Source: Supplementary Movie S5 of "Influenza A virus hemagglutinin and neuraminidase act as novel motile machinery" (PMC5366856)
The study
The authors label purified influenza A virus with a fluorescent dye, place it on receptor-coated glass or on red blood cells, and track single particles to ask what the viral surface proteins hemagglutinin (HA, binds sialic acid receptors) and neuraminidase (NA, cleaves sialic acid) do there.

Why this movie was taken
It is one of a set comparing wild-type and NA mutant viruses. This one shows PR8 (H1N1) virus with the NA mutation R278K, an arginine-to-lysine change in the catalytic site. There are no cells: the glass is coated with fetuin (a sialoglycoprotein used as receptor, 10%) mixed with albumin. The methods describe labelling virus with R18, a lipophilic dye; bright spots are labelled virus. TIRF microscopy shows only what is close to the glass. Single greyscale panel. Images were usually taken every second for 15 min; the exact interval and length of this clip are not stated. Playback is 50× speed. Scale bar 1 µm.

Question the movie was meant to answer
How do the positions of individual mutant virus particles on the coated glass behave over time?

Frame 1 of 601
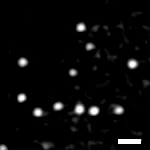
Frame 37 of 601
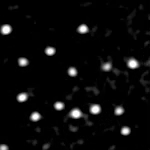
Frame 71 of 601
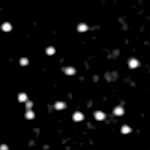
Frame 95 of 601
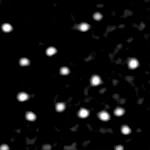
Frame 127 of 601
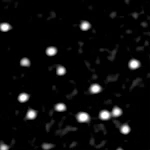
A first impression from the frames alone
Some 'anchored' virions creep for hundreds of frames, each in its own persistent direction. Seen: the upper virion moves about 0.45 µm rightward in small steps (near 1-18, 103-138, 165-193 and 412-429) with no clear backward step. The lower-row virion moves a similar distance rightward until about frame 326, then stops. The upper member of the lower-right pair moves about 0.4 µm rightward. The left-edge virion creeps about 0.2 µm leftward until it leaves view, opposite to the shared 0.15-0.2 µm rightward creep of the steadiest virions. Inference: the opposed direction weakens the summary's weak-flow or drift explanation. It also qualifies note 16's statement that no directed run occurred: there is no fast run, but there may be slow biased stepping. A virion that weakly cleaves the receptor behind it would be biased toward fresh sialic acid (burnt-bridge logic). Four tracks are few, and random steps can look persistent.

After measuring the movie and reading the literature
Flu particles may weakly keep their stepping direction
On receptor-coated glass, mutant flu particles move in small jumps, and taken together their movement shows a slight tendency to carry on the same way, but the four particles picked out are each no straighter than chance allows and the cause is untested.

A flu particle sits on glass through many weak hemagglutinin bonds; neuraminidase cuts the receptors under it. If cut receptors stay behind, the particle should avoid going back. The reader thought four slow R278K particles showed this. The deciding tests (graded inhibition that leaves particles mobile, imaging of cut receptors) cannot be run on these files, so the cause stays untested.

The motion is there, with corrections. Tracking all particles and subtracting the shared drift of four near-static spots, +124 nm rightward, leaves 308, 317 and 388 nm rightward for the upper, lower-row and lower-right virions, and 225 nm leftward plus 316 nm upward for the left-edge one. The immobile R103K mutant drifts similarly. The motion is plateaus separated by hops. The left-edge virion moves against the drift, so drift alone fails.

For the four, persistence is not shown: 0 of 4 beats random step directions (p=0.09-0.13), and they were picked by eye from 22 tracks. Over all stepping tracks only 1 of 28 does, about the chance rate. That one, unlisted by the reader, ran nearly 0.9 µm in frames 473-601 with nine of nine steps rightward.

Pooled, there is a weak signal and evidence against it. Against: consecutive step directions are uncorrelated (0.056±0.059), though strong ratcheting would have been detected, and five-frame windows are not significant (0.21, p=0.07). For: with ten-frame windows, displacements correlate with the next and next-but-one (0.31 each, p about 0.01, 21 tracks), and in 16 tracks without the four and the straightest (0.24 and 0.32; p=0.04 and 0.02). These p values are uncorrected. Aichi2 is clear (25 tracks); wild-type PR8 is mixed (12 tracks). Tracks share no direction (Rayleigh p=0.64). Zanamivir and R103K particles show no positive correlation, but they barely move, so they check only the tracker. MSD exponents of 1.06-1.16 show why a random-walk fit looked adequate.

The source paper reports crawling and random-walk diffusion, and draws receptor cleavage, but never tests directional memory. The idea is not new: the authors' influenza C paper says spherical influenza A can go anywhere except directly backward, and filamentous influenza A has a demonstrated Brownian ratchet. Only the small measured correlation is left as new.

I put weak real persistence at 0.55 and receptor cleavage as its cause at 0.3. Multi-frame crawls, particle polarity and patchy coating remain open.

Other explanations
1. Chance plus picking the straightest tracks: sufficient for the four named virions (0.7), each at p=0.09-0.13 among 22 tracks. For the population about 0.3: 16 tracks without them and the straightest still give lag-1 0.24 (p=0.04) and lag-2 0.32 (p=0.02) at 10-frame windows, but nothing significant at 5-frame windows, and these p values are uncorrected.
2. Stage drift or flow as sole cause: 0.05. It gives about 0.12 µm rightward, but corrected directions are unaligned and the left-edge virion goes against it.
3. One slow crawl spread over many frames and counted as several correlated displacements, with no receptor memory: about 0.3. Favoured by the null step-level lag-1; lag-2 at 10-frame windows argues partly against.
4. Elongated or NA-polarised virions (as in PMC6516830): about 0.15. Spots are diffraction-limited and one colour; untestable here.
5. Patchy fetuin coating guiding particles: 0.15; untestable here.
6. Tracking artefacts (neighbour merging, edge clipping, identity swaps): about 0.1. Known bad edge tracks were left out and gaps filled without interpolation in the final test; the left-edge virion itself is within 2-7 px of the border, so its leftward distance is uncertain.

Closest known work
Nearest: PMC5752937 (passages opened; same first author, influenza C). It already states that IAV NAs degrade receptors along the path 'preventing the virus from moving backward', and that a spherical IAV can move in all directions 'except for directly backward', giving a pattern that resembles random; filamentous influenza C moves straight. Left as new: only a small measured directional correlation in influenza A clips that those authors describe as random.
PMC6516830 (passages opened): filamentous IAV on fetuin shows Brownian-ratchet persistent motion with cleaved-receptor trails. Differs: filamentous, NA-polarised; spherical particles not simulated because rotation should randomise direction.
PMC6107293 (passages opened): NA-dependent rolling of spherical IAV; no tracked persistence in the passages read.
PMC10214370 (passages opened): IAV on receptor gradients, no directional bias seen; a different question.
PMC5366856: source paper, opened.

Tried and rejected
Step-by-step direction test: not significant, lag-1 0.056±0.059, 0.006 without the straightest track. The same pipeline recovered simulated persistence of mean cosine 0.24 with power 0.83 and 0.38 with power 1.0, so strong step-level ratcheting is unlikely. Per-track tests: 1 of 28 significant. Common flow: Rayleigh p=0.64. The first windowed test used gap interpolation and an ideal random-angle null that could inflate correlation, so it was repeated without interpolation and with noise-matched surrogates; the 5-frame result for R278K then lost significance (p=0.07, was 0.018). A slower version gave no output. R278K against wild type: too noisy to rank. Repeated frames: none in the main movie or in S2, S3, S4, S6.

